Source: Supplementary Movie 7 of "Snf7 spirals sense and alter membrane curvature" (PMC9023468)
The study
The authors use high-speed atomic force microscopy (HS-AFM) to film purified budding yeast Snf7, a protein known to polymerise into filaments and spirals on membranes. They vary the shape and stiffness of the membrane support and how crowded the protein is.

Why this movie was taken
Earlier films were made with the membrane packed with Snf7, so neighbours could restrict each assembly. Here Snf7 was titrated up to only about 300 nM (sub-saturating) on a flat lipid bilayer (DOPC/DOPS, 6:4) supported on rigid mica. There are no cells and no other ESCRT proteins. The single grey panel is a surface scan, not fluorescence; in such topographs brighter normally means higher. Imaging is at room temperature. The printed clock runs from 0 to 224 s; with 57 frames this is about 4 s per frame. It starts with assemblies already present, so 0 s is not the time of Snf7 addition. Scale bar 1 µm.

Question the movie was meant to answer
What shape, size and arrangement do Snf7 assemblies take when not crowded, and do these change over time?

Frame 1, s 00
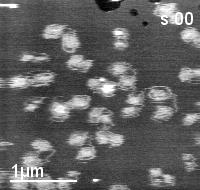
Snf7 is an ESCRT-III subunit that in cells is nucleated by upstream ESCRTs. Its monomers open, bind acidic lipid and join end to end into curved filaments [PMC4720517]. In other work these filaments wind into flat spirals, which have been proposed to store bending energy like a watch spring. Here Snf7 has only a negatively charged bilayer on mica, which resists bending, so the film probes the shape the polymer adopts by itself, and whether it keeps growing or rearranging, when neighbours do not press on it.

At clock zero Snf7 has already polymerised into discrete patches, mostly 0.2 to 0.3 µm across and separated by bare membrane; the black pits nearby are probably bilayer defects. Concentric strands show within several patches, consistent with spirals, though individual turns are mostly unresolved. Many patches sit in twos. In the clearest pair, right of centre, outer strands arc from one disc toward the other, and at lower left a filament loops out beside two neighbouring discs. This suggests that partners share filaments rather than merely touching, but one frame cannot show how the pairs arose. The brightest centres stand higher, perhaps from tighter packing or overlying filaments. Whether these assemblies are still growing or have settled is not yet known.

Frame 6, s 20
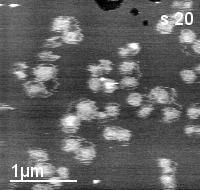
The Snf7 assemblies are mobile on the bilayer, and many travel as pairs. The membrane pits stay in place while pairs slide by up to a few tenths of a micrometre and pivot by different amounts, so this is not stage drift. The pair at far left turns from side by side to nearly stacked over about 16 s, yet its discs stay together. The pair beside the fixed bright spot near the centre hardly travels, perhaps because it is caught on a defect or debris.

Joint turning strengthens the idea that partners are physically linked. Loose strands support it: around 12 s one arched across both discs of the pair left of centre, and by 20 s another loops beside the far-left pair. Lipid fluidity probably lets bound filaments diffuse with little restraint from neighbours, though the scanning tip may push them too. Disc size shows no clear net change, so growth is slow or has stopped; flattened outlines partly reflect movement during each scan.

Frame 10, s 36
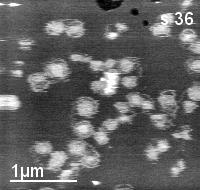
Snf7 partners behave as two coils joined by a flexible filament, neither a rigid unit nor two discs that merely touch. In the pair just right of the fixed bright spot, at 32 s a strand leaves the upper disc, bows out and returns toward the lower one; the far-left pair shows a similar outer loop. The large pair below and left of that spot opens to a clear gap, closes at 32 s and opens again, yet its coils stay within about 0.3 µm of each other. Such slack would also let partners swivel: the pair below centre turns by roughly a right angle.

Partners are often similar in size, and small pairs generally wander farther, as lower drag would predict. Matched sizes could arise if one filament coiled at both ends, but coiling itself is not seen. I see no clear growth, fusion or splitting. The tall disc against the fixed spot is there in every scan and smears into a block only at 36 s, so the tip probably dragged a mobile coil during that scan.

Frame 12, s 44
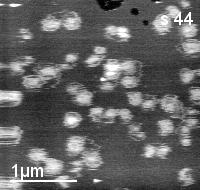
Snf7 pairs keep swivelling, but one link now appears to fail. Below-left of the fixed spot, the tall-centred coil and its large partner lie about 0.28 µm apart, centre to centre, at 36 and 40 s, with loose strands beside the partner. By 44 s they stand nearly 0.4 µm apart with no visible linker, and a faint, loosely coiled patch lies against the partner on the side away from the tall coil. No such patch was there 4 s earlier. The filament probably broke or pulled free, and its slack recoiled beside the coil that kept it, though a small assembly arriving between scans cannot be excluded.

Other connections hold. The upper-left pair tilts to a diagonal at 40 s and returns to side by side at 44 s, when a loose strand arches over both discs. The pair right of the fixed spot keeps its outer loop in all three scans, better explained by a bound, slack filament than by scan noise.

Several small discs left of the large right-hand pair gather into a compact group of four at 40 s, then lie mostly in a row. They stay separate, so contact alone does not fuse them. Established discs show no net growth.

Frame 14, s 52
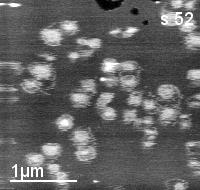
Snf7 coils that have lost their link can drift apart, whereas linked partners separate and swing without parting. The tall-centred disc left of centre is nearly 0.6 µm from its former partner at 48 s, about twice their spacing while paired, and carries no visible strand in either scan. By 52 s a faint disc lies against that former partner, which has shrunk from about 0.3 to 0.25 µm across. One half of the broken pair therefore seems to be becoming a new, unequal pair, probably by giving up some of its own filament.

In the large right-hand pair, a strand trails from one ringed disc at 44 and 48 s. By 52 s the discs are stacked, and an arc runs down their outer side from one to the other. The far-left pair opens at 48 s, with a long bowed filament spanning its discs, and a similar loop remains at 52 s. Both are hard to explain by discs that merely touch.

The lower-left pair swings steadily by roughly 60–70° in 8 s, with a loop beneath it at 48 s. Two small pairs meet at upper centre and lie alongside each other without fusing, though partner exchange cannot be excluded. Discs show no clear net growth.

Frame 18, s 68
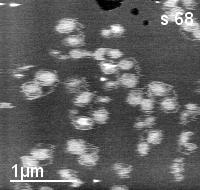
Snf7 pairs go on turning about a flexible link, and the two halves of the broken pair both gain loose filament. The tall-centred disc left of centre, bare at 52 s, has a strand jutting from its edge at 56–64 s and open turns beneath it by 64–68 s. Its former partner, just above, keeps the faint, frayed disc that appeared beside it after the separation. That disc is therefore more likely a new coil being wound than an old one coming apart, and the tall disc may be starting the same process.

The far-left pair shows an intact link best: loose turns surround both discs at 60 and 64 s, then by 68 s one strand sweeps along the outer side from disc to disc, like a slack belt. The large right-hand pair closes to a diagonal at 60 s and reopens with an arc again spanning both discs. The upper-left pair turns by nearly 90° over the interval, mostly between 56–60 s and 64–68 s, suggesting irregular, probably thermal swivelling with some tip influence.

Two small pairs at upper centre end up in a bridged row, but their discs remain distinct. Established discs show no net growth.

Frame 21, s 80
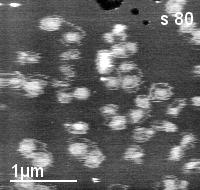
Snf7 pairs still open and close around a slack tether, but a second pair now seems to come apart. In the large right-hand pair, the arc spans both discs at 72 s. At 76 s the upper disc stands alone with an open turn around it, and by 80 s loose turns encircle it. Its partner has probably moved down among the smaller discs, where a compact disc with a faint new neighbour appears at 76 s; 4 s sampling leaves its identity uncertain. The strand seems to have broken and coiled back onto each half, as in the tall-centred disc and its former partner.

That tall-centred disc, left of centre, carries a loose loop at 72 s and a short projection at 80 s, so its outer filament is still poorly wound.

The upper-left pair shows an intact tether: its discs part, close at 76 s, then stand well apart at 80 s, with a filament leaving one disc and curving round the outside of the other. Reversible opening within 4 s suggests slack being pulled out and relaxing, rather than coils unwinding and regrowing.

The tall patch beside the fixed spot is suddenly elongated, probably because the tip dragged it, since discs elsewhere show no net growth.

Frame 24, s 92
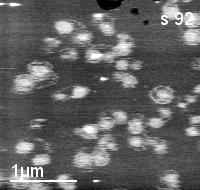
Snf7 loses a third link here while other pairs keep theirs. The two coils just right of the fixed spot share an outer loop at 88 s. By 92 s that loop is gone and each coil has its own small, faint neighbour, so one pair has become two unequal pairs within 4 s. The upper coil is also smaller, about 0.19 instead of 0.23 µm across. The shared filament probably broke, and each half wound its freed length into a new coil.

The unequal pair left of centre, made after the tall disc separated, is now visibly tethered: a strand spans both discs at 88 s and runs from small to large at 92 s. The new small disc is therefore a linked partner, not debris being shed.

By 92 s loose, roughly parallel arcs sweep along the outer side of the far-left pair, so some links probably contain more than one filament or turn. The lower-left pair parts to a gap with an arc on its outer side, and the upper-left pair closes at 88 s, then reopens with its arc still present.

The ringed disc at right stands clear of neighbours by 92 s, its loose turn encircling an off-centre coil, so it is still a lone coil. The tall patch leaves the fixed spot bare and resolves into a bright disc beside a neighbour, supporting mobile Snf7.

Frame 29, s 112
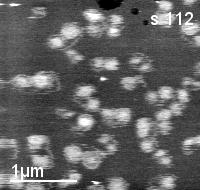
Snf7 coils left alone after a break become pairs again. The ringed disc at right, encircled by a loose turn until 92 s, has a small disc against it by 96 s; by 100 s the coil has shrunk from about 0.31 to 0.24 µm and its neighbour is about 0.17 µm across. Its loose turns were probably rewound as the new coil. The tall-centred disc left of centre also throws out a long loop at 100 s, with a faint patch beside it at 108 s.

Intact tethers keep their place relative to their two coils. In the upper-left pair, the lower disc swings from one side of its partner to the other, roughly 90°, between 92 and 104 s, and the linking strand goes with it. Scan noise or passing loose filament should not co-rotate like this.

The far-left pair nearly touches the unequal pair left of centre at 104 s, yet both separate intact, so contact does not readily cause fusion.

The other tall disc, which left the fixed spot, travels about 0.6 µm to the large pit. At 104 s it smears along that path, so the tip probably dragged it, yet its fainter partner arrives with it. The field now holds more discs than at the start, mostly small ones, though established coils do not enlarge.

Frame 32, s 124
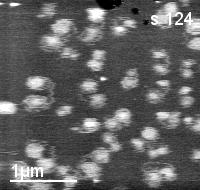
The Snf7 tethers stay flexible while holding both coils, and the far-left pair shows this through a full quarter turn. Its discs go from side by side at 112 s, through diagonal, to stacked at 124 s. Its loose arcs turn with it, opening into a broad loop at 120 s and ending as one wavy strand joining the outer edges of both coils. The lower-left pair keeps its outer arc in every scan, and at 124 s that arc also looks zigzag. This probably reflects a slack filament fluctuating between successive scan lines rather than a fixed kinked shape.

The crowded small discs at right spread out into several separate twos, at least two with an arc on one side. Crowding there was therefore temporary contact, and pairing looks like the common state of small assemblies too, although exact partners cannot be traced through the crowd. The tall-centred disc keeps a short tail in all four scans, perhaps a loose end or a poorly coiled partner. No net growth is evident.

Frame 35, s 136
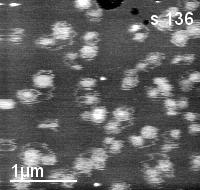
The Snf7 tethers are most exposed now, and unequal coils prove to be linked like equal ones. In the far-left pair, the coils swing from stacked to diagonal by 128 s, then part. By 136 s a wide loop leaves the outer turns of the lower coil and returns beneath the upper one, so the linker is probably continuous with their outer filament turns. The lower-left pair also swivels, pressed together at 128 s, and its slack arc reappears on the same outer side. Two unequal pairs right of and below centre show comparable arcs at 136 s, including one that had no clear linker at 124 s.

The tall disc's tail gives way at 136 s to a fainter, lower patch against it, favouring a small, poorly coiled partner. At the left edge, an oval outline without a raised core appears at 128 and 136 s, perhaps an uncoiled filament loop, though the field edge hides any neighbour. Net growth remains unseen.

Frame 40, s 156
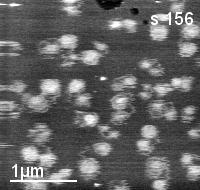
The slack between Snf7 coils is repeatedly taken up and released, and it can appear on either side of a pair. In the upper-left pair, a long loop bows out to one side at 144 s and is unresolved when the discs close at 148 s. By 152 s a wide ring lies beside the smaller disc on the opposite side, and it is smaller at 156 s. Either the pair flipped between scans or slack passed around the coils, so my earlier claim that tethers keep their side is too strong.

In the far-left pair, loose arcs fill the gap at 152 s, then gather around the lower coil as the discs close at 156 s. Its outer turns probably feed the linker reversibly. The lower-central pair now parts widely, exposing a thin arc beside it.

Flattened outlines recur at the left edge amid scan streaks, weakening my uncoiled-loop reading. No net growth or lasting fusion is evident.

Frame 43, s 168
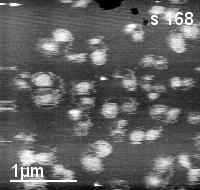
Snf7 filament has passed from the tall-centred disc into a partner of its own. The disc and its loose skirt together measure about 0.28 µm across up to 160 s. By 164 s they are resolved as two discs of about 0.2 µm or less, joined by a strand that also curves between them at 168 s. The high core of the tall disc is smaller too, so the partner was probably wound from its turns rather than captured ready-made. The new disc lies below the tall one.

Linkers now look like several outer filament turns shared by two coils. In the far-left pair, slack forms a wide loop beside the lower disc at 164 s. By 168 s the discs are stacked, and several roughly parallel arcs leave the upper coil, sweep round one side and join the lower. That continuity supports slack passing between linker and outer turns, though single strands cannot be traced end to end.

The pair at lower right shows a broad outer arc at 160 s, then turns side by side with the arc unresolved, while the lower-central pair closes after its wide parting. The far-left and unequal pairs touch at 160 s and separate again. Long-standing pairs thus hold their size, while the lone coil has divided its filament between two.

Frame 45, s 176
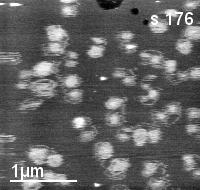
Snf7 pairs redistribute slack while they turn, and loose turns can open inside one coil while its partner stays compact. In the far-left pair, wavy strands spread well out from both discs at 172 s. By 176 s those outer strands are less evident, and the lower disc shows separated, nested turns. Slack has probably been taken into that coil, although motion during the scan could exaggerate the spacing. The lower-central pair shows something similar: loose turns edge its upper coil at 172 s, then surround the lower one at 176 s after a large swing.

The upper-left pair turns from side by side to stacked between 172 and 176 s, its spanning strand apparently turning with it. The strand therefore can co-rotate, even if it does not always keep its side. At 176 s an arc rounds the outer side of the tall disc's loose partner, strengthening the case for a linked pair. A small streaked patch near the upper-left pair resolves into two discs, which is probably reorientation rather than splitting. No net growth is evident.

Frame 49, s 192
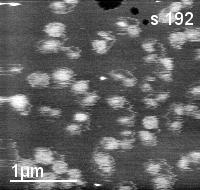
Snf7 coils keep exchanging slack with their linkers, and the opening inside the far-left pair's lower coil proves reversible. Loose turns still ring that coil at 180 s, while a strand rises from it toward its partner. By 184 s the coil is more compact and a wavy filament runs down the outside of the pair; by 192 s the discs lie side by side and loose strands edge the other coil instead. Slack has probably passed through the linker from one coil toward the other, so the opening was not the start of disassembly.

The tall disc's loosely coiled partner swings beneath it to the other side, with an arc still spanning both at 192 s. The pair just below and right of the fixed spot parts widely, exposing a wavy strand between its discs. Smaller pairs show similar loops.

A tall disc that appears by 188 s at left slid in from the field edge rather than assembling there. Discs crowding together at lower left stay distinct, and no net growth is evident.

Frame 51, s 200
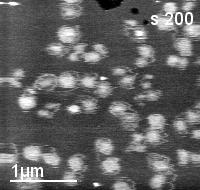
Snf7's coils loosen and tighten at their edges while the cores persist, and at 200 s loose turns show in both members of the far-left pair. The left coil, compact at 192 s, shows nested turns by 196 s, then a single loop standing clear around its core; looser strands also edge its partner. Slack therefore need not leave one coil to appear in the other. Probably the outermost turns are weakly held laterally while inner turns stay packed, though scan motion may exaggerate the spacing.

The tall disc's loose partner swings from below to beside it and by 200 s covers at least as much membrane as the tall disc, each about 0.2 µm across. Filament may still be passing to it, although sizes vary from scan to scan and reorientation could explain part of the change. The second tall disc also has a small companion, which moves from below to above, so it is probably an unequal pair as well. The pair below-right of the fixed spot closes after its wide parting.

The lower-left crowd separates into twos, while two small pairs meet near the upper-left pair without fusing. At the left edge, a loop now rises from a disc, so the earlier outlines were probably linkers partly out of view. Established discs show no net growth.

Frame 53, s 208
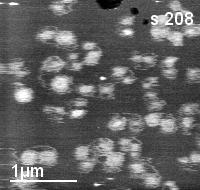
Snf7's linker now shows clearly in the far-left pair. The coils swing from side by side to stacked within 4 s, then part, and by 208 s an arc leaves the outer edge of the loose upper coil and bows across the gap to the compact lower one. The upper coil has carried open turns through the whole swing, so the looseness is not just a one-scan distortion. The linker and those open turns are probably the same filament, with slack unevenly shared between coils.

The lower-left pair draws together as an arc spans both discs, and the lower-right pair keeps its arc on the same outer side while it turns. The pair with loose turns right of centre goes from stacked to side by side in 4 s, ending against the large pair in a row of four distinct discs. The two lower-central pairs also close up, with loose strands in the space between them; their loops may overlap, but no fusion or net growth is evident.

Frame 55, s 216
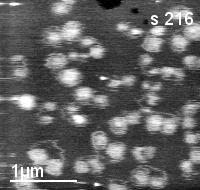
Snf7 coils draw slack in and let it out within seconds, and the far-left pair now shows the uptake half. The arc across its gap shortens as the discs meet at 212 s and is unresolved by 216 s. The upper coil stays loose and the lower compact, so the slack probably rejoined the outer turns. The lower-left pair does the reverse: its arc is hardly visible at 212 s, then a wide, wavy loop stands off both discs at 216 s. The upper-left and large right-hand pairs also part at 212 s, with loose strands between or beside the discs, and close again.

The lower-central crowd and the row of four separate into distinct pairs, again without fusion. A thin strand descends from one ringed lower-central coil toward the neighbouring pair, so a brief link between pairs cannot be excluded. The second tall disc's companion is not visible at 216 s, leaving its pairing uncertain. No net growth is evident.

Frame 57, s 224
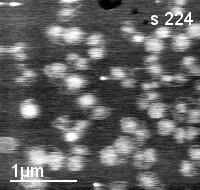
Snf7 coils finish the movie as separate discs, mostly in flexible twos. The lower-left pair's wide, wavy loop at 216 s becomes a closer arc at 220 s and is unresolved by 224 s, when the discs lie side by side. The strand may have rejoined the outer turns, but the whole scan loses sharpness over these seconds, so thin filaments fade everywhere and the last step cannot be trusted. The large right-hand pair turns from side by side to stacked by 220 s, then opens diagonally.

The lower-central pair swings past its neighbours, and no strand is resolved between it and the small pair below, so the possible link between pairs in my last note is not supported. A small pair crowds against the tall disc and its partner, hiding who belongs to whom; the second tall disc's companion also stays uncertain.

Before this blurring, discs under 0.2 µm had roughly doubled since the start, from about 9 to about 21 in view, while larger discs stayed near 23. Long-standing pairs kept their area, and there was no lasting fusion. Uncrowded Snf7 therefore looks stable within linked pairs but not fixed as a population: pairs sometimes split, their coils form new small partners, and other small assemblies probably arrive from solution or beyond the field.

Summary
Snf7 polymerises on the acidic bilayer into flat coils up to about 0.3 µm across, most sitting in twos and probably wound from shared filaments. They are already assembled at 0 s. Pairs slide and swivel past fixed membrane pits throughout, driven probably by thermal motion in the fluid lipid, with some push from the tip. Strands bow from one disc to the other (far-left pair at 68, 124, 136 and 208 s), and the far-left arc shortens and disappears at 208–216 s, so slack probably rejoins outer turns that loosen and tighten (176–200 s). Some links fail: three pairs appear to split, at 40–44, 72–76 and 88–92 s, and the separated coils then acquire small new partners. The tall-centred disc does so slowly, dividing into two linked discs of about 0.2 µm by 164 s. Colliding pairs separate without visible lasting fusion. Discs smaller than 0.2 µm rise from about 9 to 21 in view, while larger ones stay near 23.

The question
Largely answered for shape, partly for change. Uncrowded Snf7 forms separate, roughly round coils, about 0.15 to 0.3 µm across, mostly arranged as linked twos; 0, 68, 124 and 192 s show this best. Spacing, orientation and visible linker change within seconds. Intact large pairs keep their area (far-left and upper-left), but split pairs do not: their coils shrink as small partners appear. The movie shows how some new pairs arise, not how the first ones formed. It does not show whether one continuous filament makes both coils, their winding directions, or whether subunits exchange. Nor can it isolate the effect of crowding, since no crowded sample is shown.

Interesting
1. A broken pair becomes two unequal pairs. The tall disc parts from its partner to nearly 0.6 µm by 48 s, and both later have partners; the pair right of the fixed spot becomes two pairs between 88 and 92 s. Probably the shared filament breaks and each free length coils up. Moderately sure of the splitting, less sure of the break, which could be helped by the tip and falls between scans. Test: faster, lower-force HS-AFM, and compare splitting rates at different tip forces.

2. Slack seems to pass between linker and outer coil turns (176–208 s), and filament from the tall disc into its new partner (160–164 s). Outer turns may bind each other weakly. Moderately sure; scan motion distorts spacing, and the last scans (216–224 s) lose sharpness. Test: measure contour lengths in one pair, with varied salt to change lateral binding.

3. Small discs roughly double and the covered area rises from about 23 to 26% by 212 s, without enlargement of intact large pairs. Splitting can add discs but not cover, so some Snf7 probably also binds from solution or slides in. Low confidence in the balance. Test: larger-field imaging with disc tracking, then washing out free Snf7; two-colour preassembled populations would reveal exchange.

